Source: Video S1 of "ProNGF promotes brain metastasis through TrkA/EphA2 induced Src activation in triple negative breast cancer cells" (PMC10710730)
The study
The authors use human triple-negative breast cancer cell lines to test how the growth factor precursor proNGF, its receptor TrkA and the receptor EphA2 relate to the kinase Src and to steps of brain metastasis.

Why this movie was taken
It is the control-siRNA (siCTRL) half of a pair; the other half uses siRNA against EphA2. Live MDA-MB-231 cells overexpress a kinase-dead TrkA (Y670F-Y674F-Y675F) and carry an ECFP/YPet FRET biosensor of Src activity with a prenylation site. They were starved for 2 h in 0.1% serum, kept at 37 °C and imaged by confocal microscope (63x oil) in response to proNGF. Single panel: an emission-ratio image in false colour on black. The ratio is used as a readout of Src activity; no colour key is printed, but dark purple to orange and yellow appears to run from low to high. The caption mentions white profile lines, but none are seen in the first and last frames. Scale bar 15 µm. No clock is printed; the frame interval and the moment of proNGF addition are not stated.

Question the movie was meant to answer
Does the Src biosensor signal change after proNGF in cells with kinase-dead TrkA, and where in the cell is it found?

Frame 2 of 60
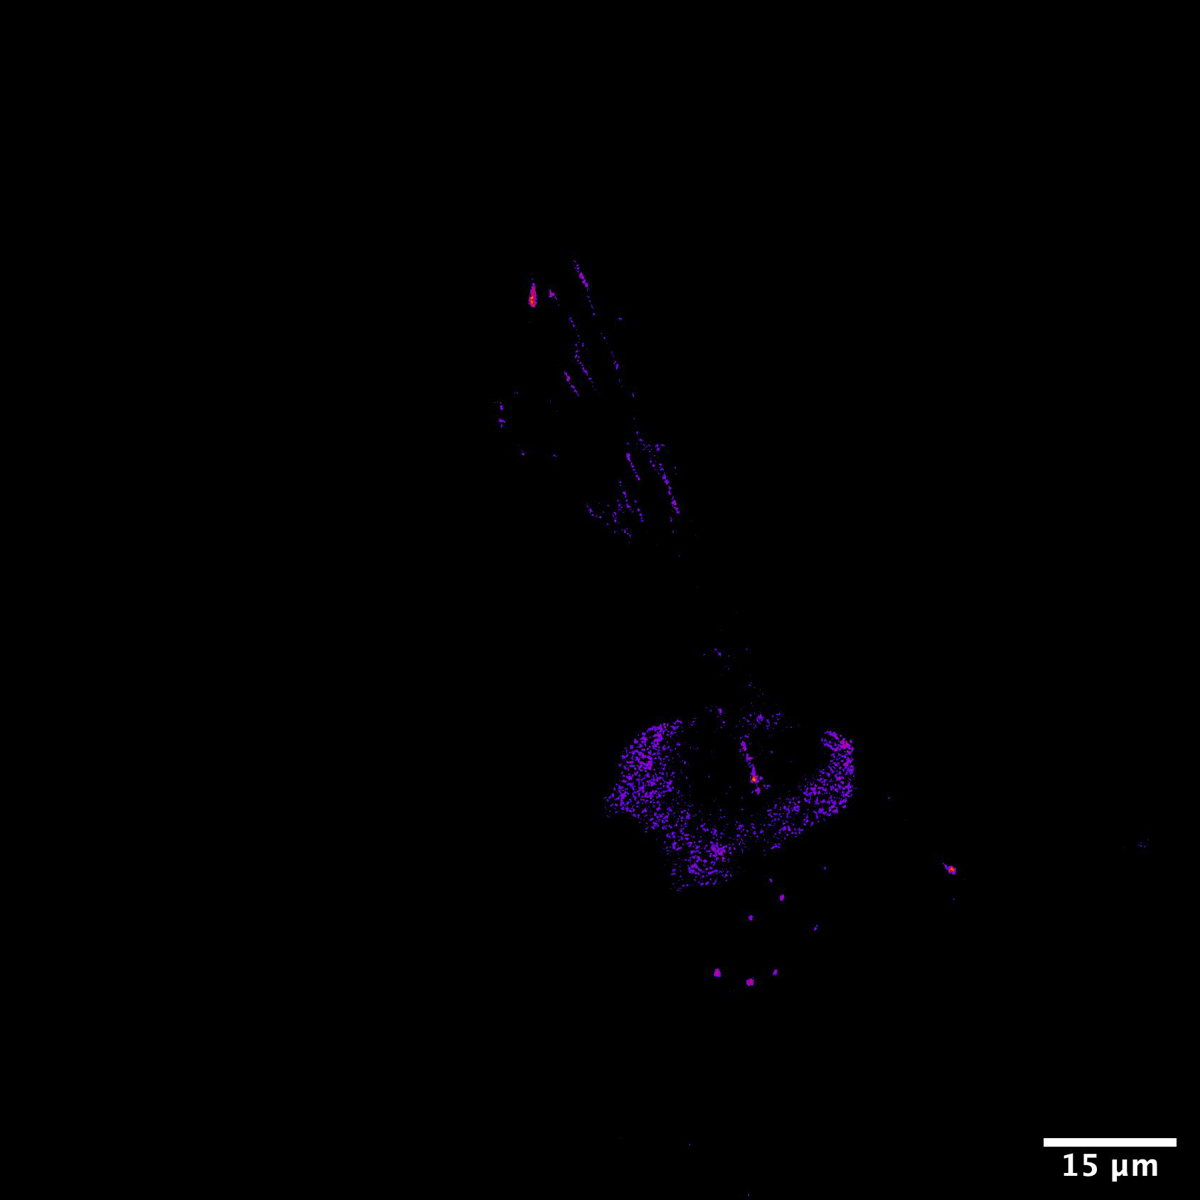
The system is a human triple-negative breast cancer cell carrying a Src sensor anchored to its membranes by a prenyl lipid. In sensors of this design, Src phosphorylates a substrate peptide, a neighbouring SH2 domain binds it, and the refolding separates the two fluorophores, which raises the ECFP-to-FRET emission ratio (PMC4935953); phosphatases reverse this. ProNGF can bind TrkA, although more weakly than mature NGF does, and it binds p75NTR more strongly (PMC6395390). The overexpressed TrkA here lacks working kinase activity. The experiment therefore asks whether proNGF can still raise Src activity without TrkA's own catalysis, perhaps through EphA2, which control siRNA should leave in place.

After serum starvation, which is meant to lower background signalling, the cell reports mostly low ratios. Sparse, low signal fills a crescent about 28 µm wide in a broad region that I will call the body. Its dark centre could be the nucleus or membrane lifted out of focus; no marker shows which. Faint parallel streaks run up to about 50 µm away, probably along a long protrusion's membrane folds, adhesions or retraction fibres. Only a few small spots are high: near the far end of the streaks, within the body and off to one side. They could be local Src activity, or unreliable ratios where the sensor is dim. Dark areas may lie below a display threshold, so they do not prove Src is inactive. Whether proNGF is already present is unknown.

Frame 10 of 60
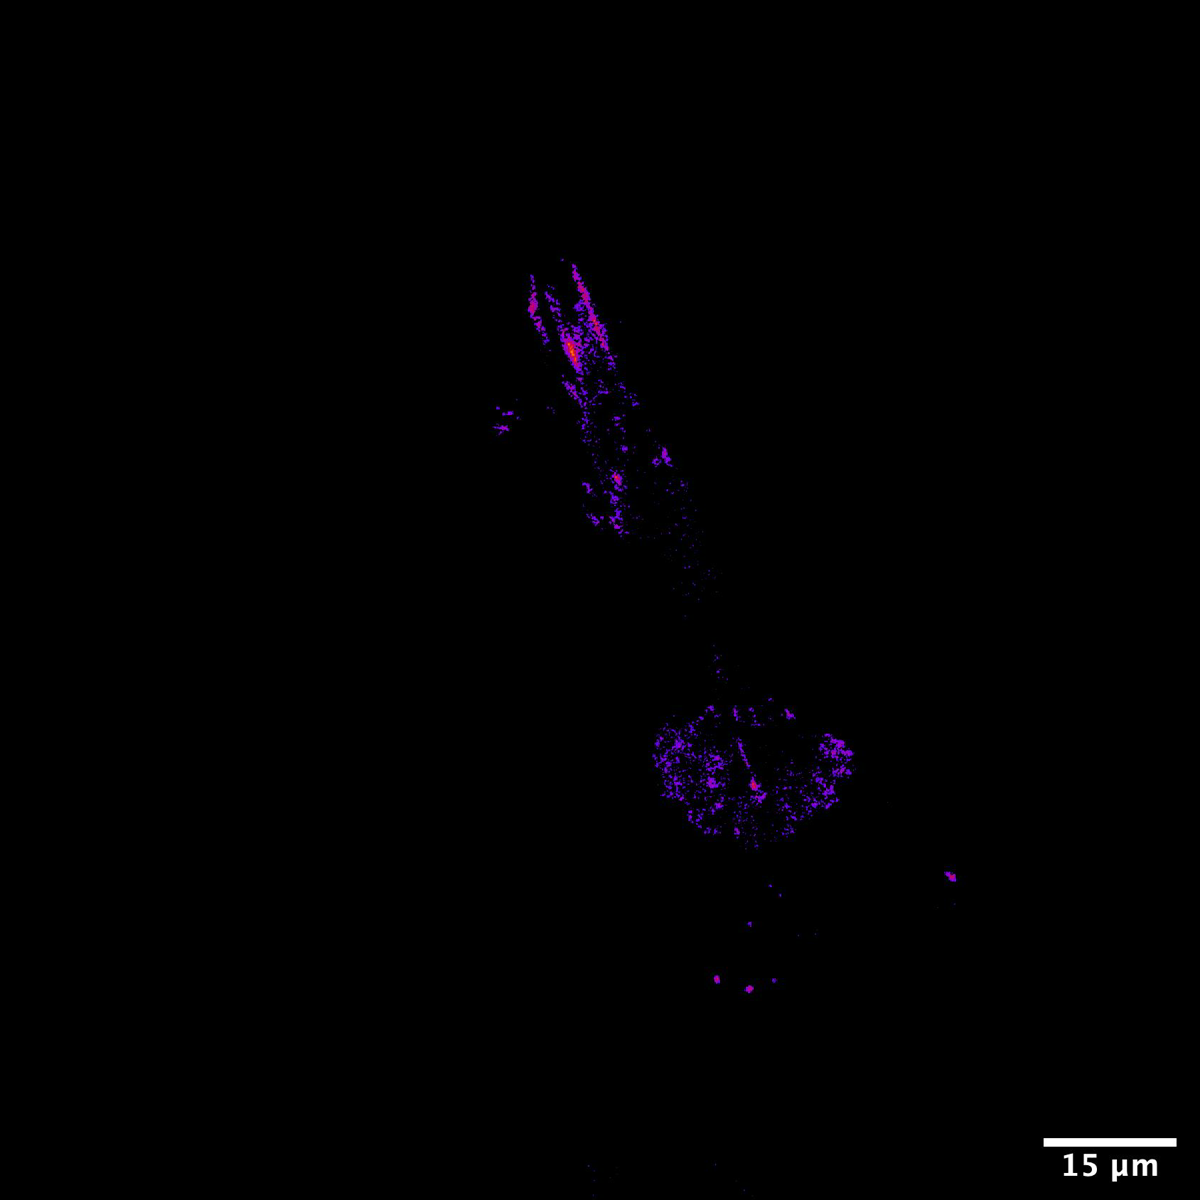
The cell's Src sensor now reports higher ratios at the far end of its long protrusion, while most of the cell body stays low. The rise has a direction: a denser patch appears toward the base of the streaks by frame 5, lies farther out in frames 6 and 7, and reaches the far end by frame 9, about 20 µm away. High ratios there persist into frame 10, beyond the flicker that dims and restores the whole cell between frames.

Two processes could produce this: Src activation spreading outward through the membrane, or sensor-bearing membrane advancing between pre-existing fibres. The second is plausible because the opposite, lower-left side of the body's signal has drawn in by about 5 µm, as in rear retraction, although a falling signal there would look similar. Src promotes adhesion turnover during migration in other cells. The isolated spots do not rise, arguing against a uniform imaging gain. A proNGF response remains possible, but its timing is unknown.

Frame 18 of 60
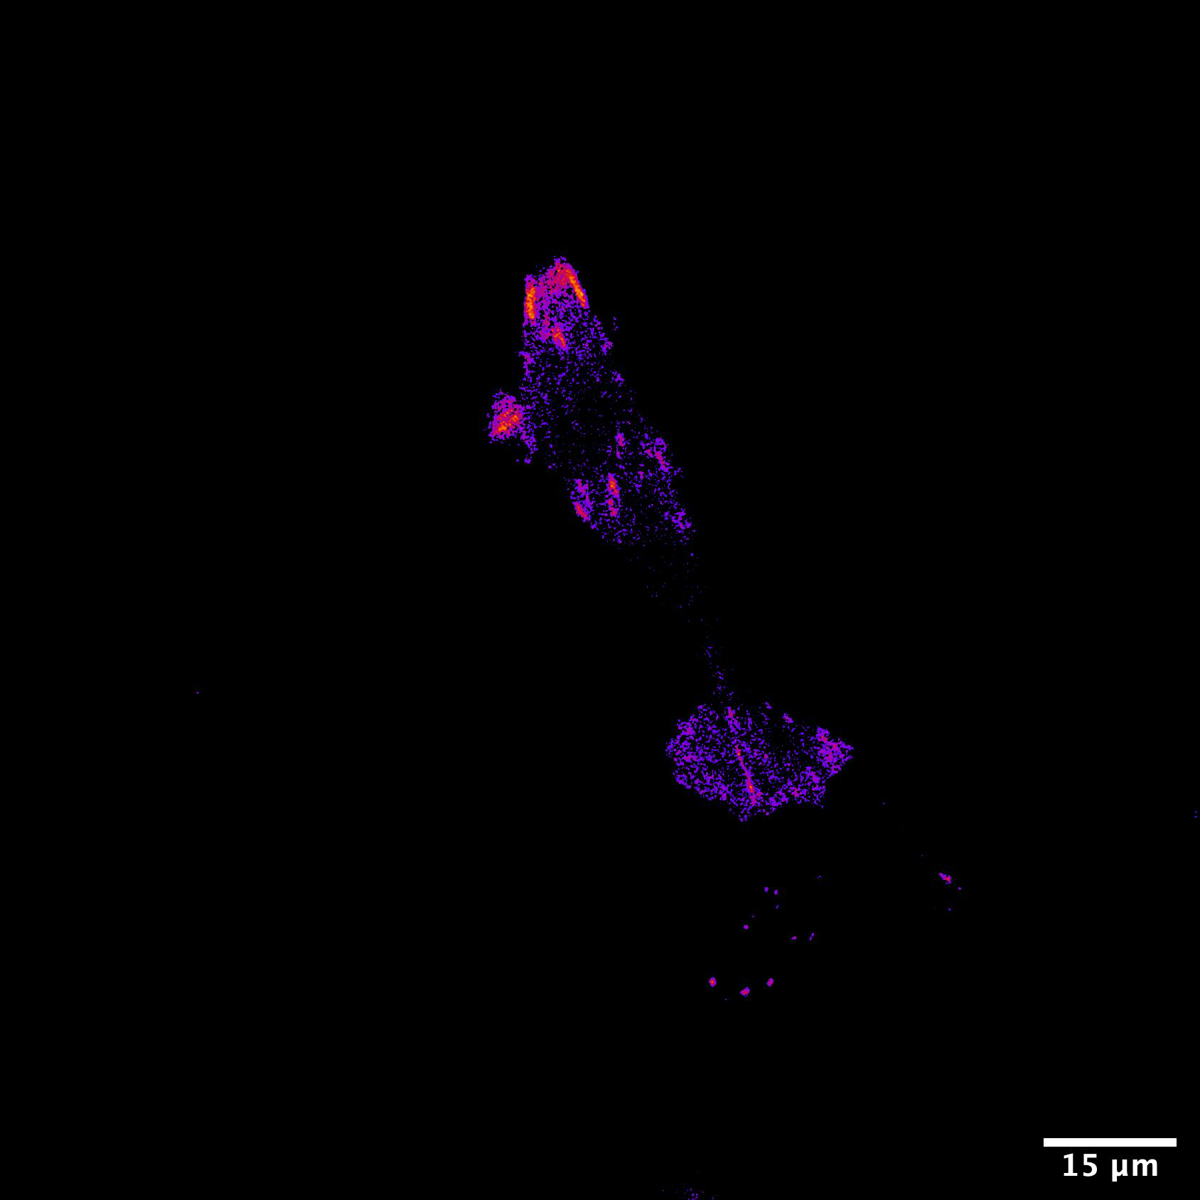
The cell now raises its Src sensor ratio at several discrete sites in the protrusion, as if it is building or engaging a leading edge. At the far end, signal fills between the separate streaks and joins their high-ratio tips into an arch, with only about 1 µm gained in length. This favours membrane filling between ribs over retraction fibres there. On the protrusion's left flank, a few specks become short rays by frame 13, then a lobe about 7 µm wide that turns high and stays so even when the rest dims in frame 17.

Nearer the base, elongated patches hold their place and strengthen, as focal adhesions would. In other MDA-MB-231 cells, Src activation accompanies adhesion assembly almost at once (PMC4935953), but no adhesion marker confirms adhesions here.

The body's ratios stay low, yet its dark centre largely fills with low signal, so membrane there is coming into contact or focus and the gap need not be a nucleus. Its rear draws in another 2–3 µm, consistent with polarised migration. Closer membrane contact or better focus could also add signal at the front, so the rise is not yet clearly a proNGF response.

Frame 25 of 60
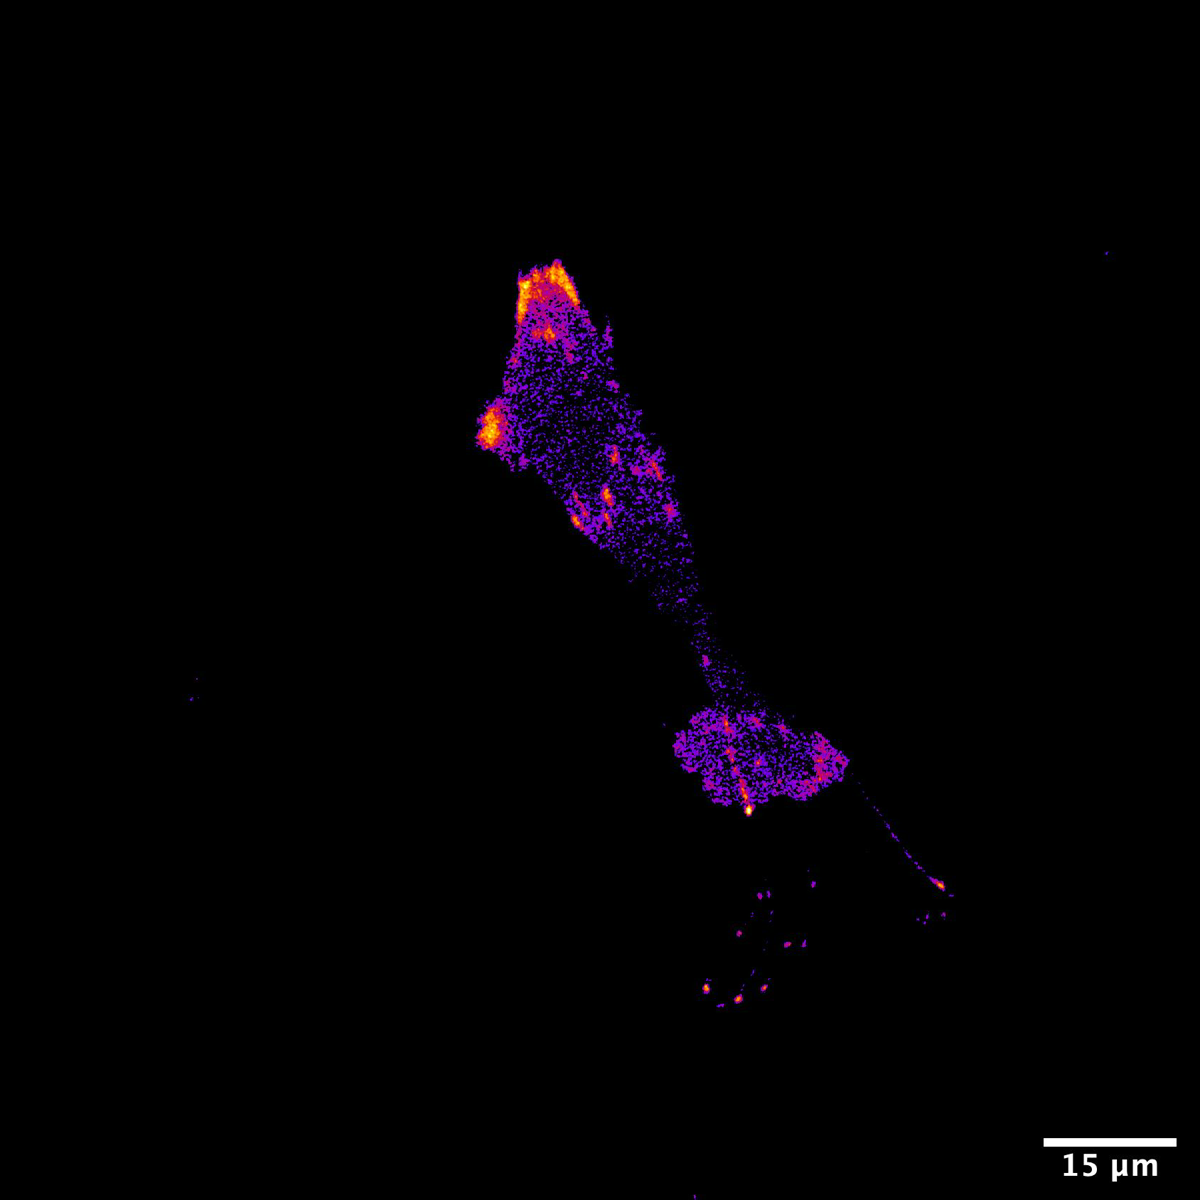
The cell is raising its Src sensor ratio most durably at its front while its rear keeps letting go of the substrate. The body also brightens through frames 18–22, while the detached spots change little, but it falls back in frame 23, so that rise is temporary and could be Src activity or membrane coming closer to the focal plane. The protrusion's tip and left-flank lobe keep most of their gain in frames 23 and 24, so their rise exceeds the flicker. Measured against the detached spots, the lobe has pushed out about 1 µm and the tip about 0.5 µm. Src signalling is therefore strengthening at edges that are growing little, perhaps through new adhesions and membrane ruffling.

The elongated patches creep about 0.5 µm toward the rear relative to those spots, as adhesions sliding under tension might; membrane folds could do the same. The rear edge draws in another 1–1.5 µm, leaving a high spot at the end of a streak, probably an anchor. A thread about 17 µm long links the body's right corner to an outlying spot, so some spots are probably retraction-fibre ends.

In frame 25 nearly everything rises, outlying spots included. That last step could be a focus or gain change, and one frame cannot show a proNGF response.

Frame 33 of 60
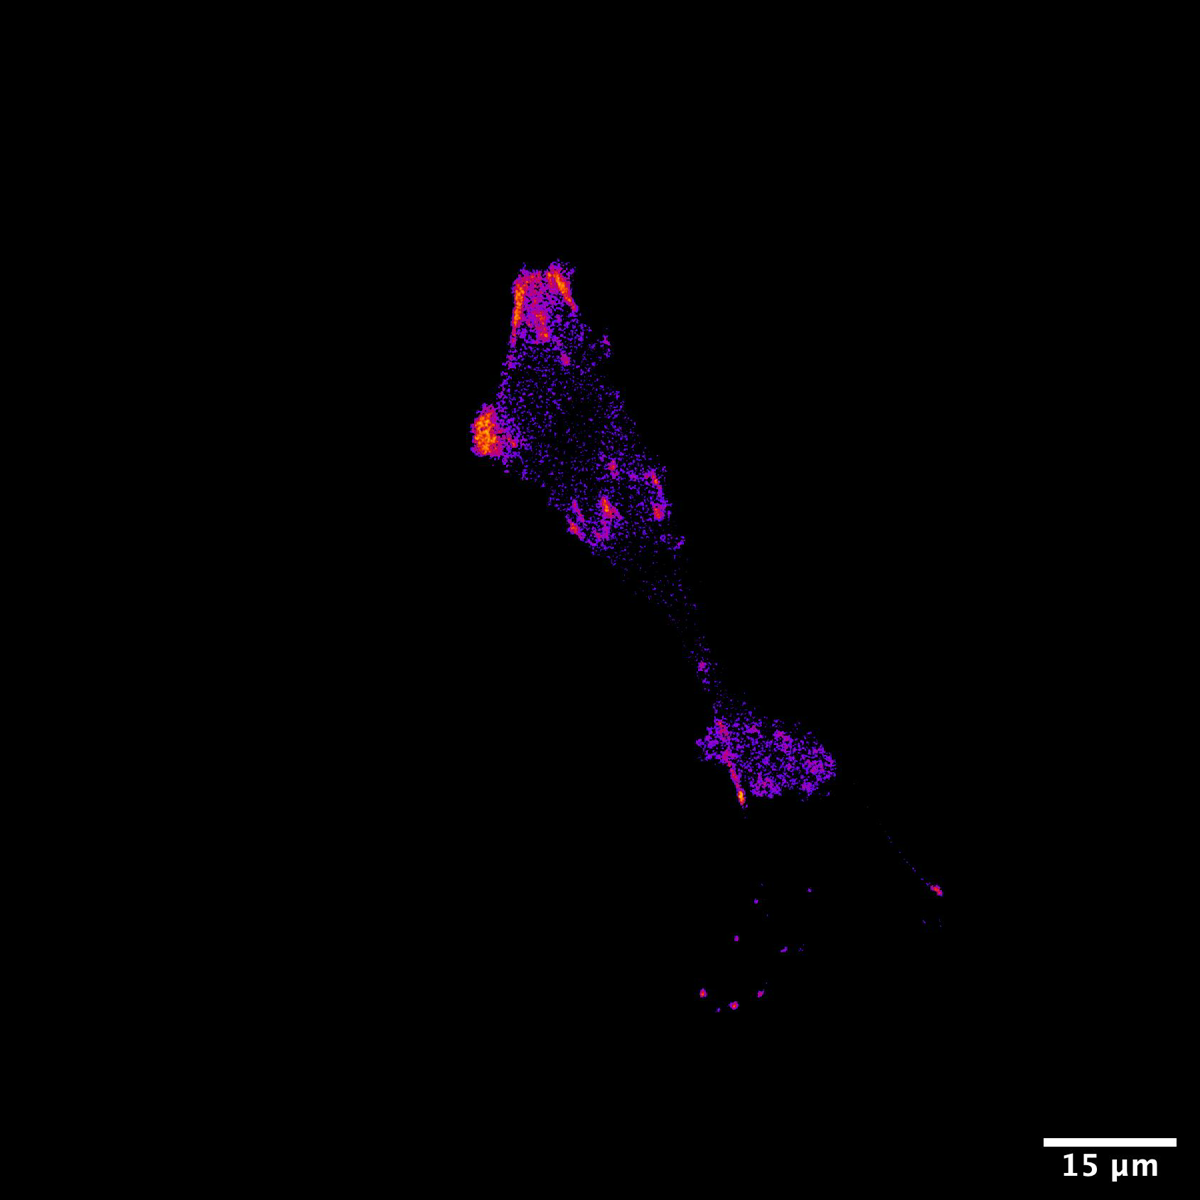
The cell is pulling its rear forward while its Src sensor signal stays concentrated at the front. Measured against the detached spots, which share a common drift, the body's left margin withdraws about 3 µm, mostly by frame 28, while the protrusion's tip advances about 0.5 µm at most. The cell is therefore shortening, probably by actomyosin contraction working against better-held front adhesions. The highest signal on the rear anchor's streak passes from its outer end to a site about 2 µm inward between frames 25 and 27, then holds there. That inner site was already raised, and a faint tail stays at the old end. The membrane thus probably thinned at the outer end around an existing inner contact, although a short slide is not excluded. The streak now projects beyond the retreating body edge.

The frame 25 rise disappears everywhere in frame 26, so it was not a lasting response. Afterwards the left lobe regains high ratios by frames 31–33 without clear outward growth. The tip's continuous high band gives way to two side ribs and a patch between them, set farther back. Src signalling may thus be redistributing among contacts rather than rising cell-wide; no proNGF-timed step is evident.

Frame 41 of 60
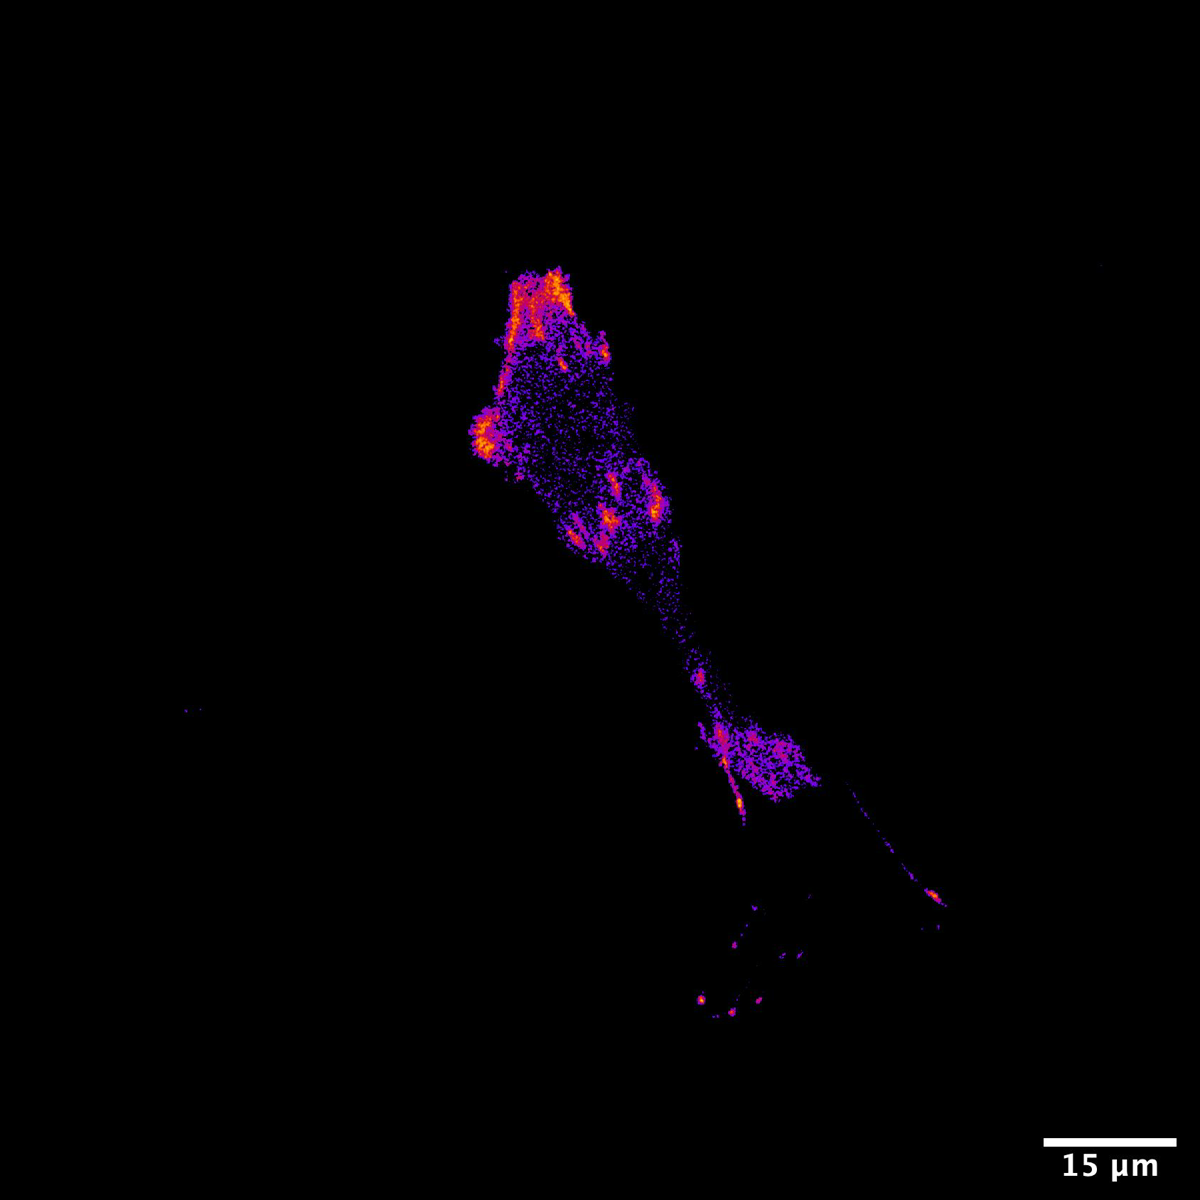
The cell's left lobe tests the substrate, fails to hold the new ground and pulls back. It pushes out a pointed extension of about 2.5 µm by frame 36, which withdraws from frame 38. Its Src sensor ratio falls mainly in frame 38, when its highest-ratio area halves; by frame 40 its edge is back and its ratios are near their frame 33 level. The fall is largely local, because the base patches, tail and remnants brighten in frame 38, although the tip's very highest ratios also dip. Src may drop as short-lived contacts fail, or the front edge may lift slightly out of focus.

The tip regains its continuous high band by frame 36 without a lasting advance. By frames 40–41 a high band extends about 5 µm down the concave margin toward the lobe, probably a membrane fold or an edge under tension between two contacts. A new raised patch also forms on the opposite flank just behind the tip. Patches near the base strengthen while creeping about 0.5 µm farther rearward, as loaded adhesions might.

The body's right margin withdraws another 1.5 µm or so, exposing more of its retraction fibre, while the rear anchor holds. Signalling and shape thus change site by site, with no evident proNGF-timed step.

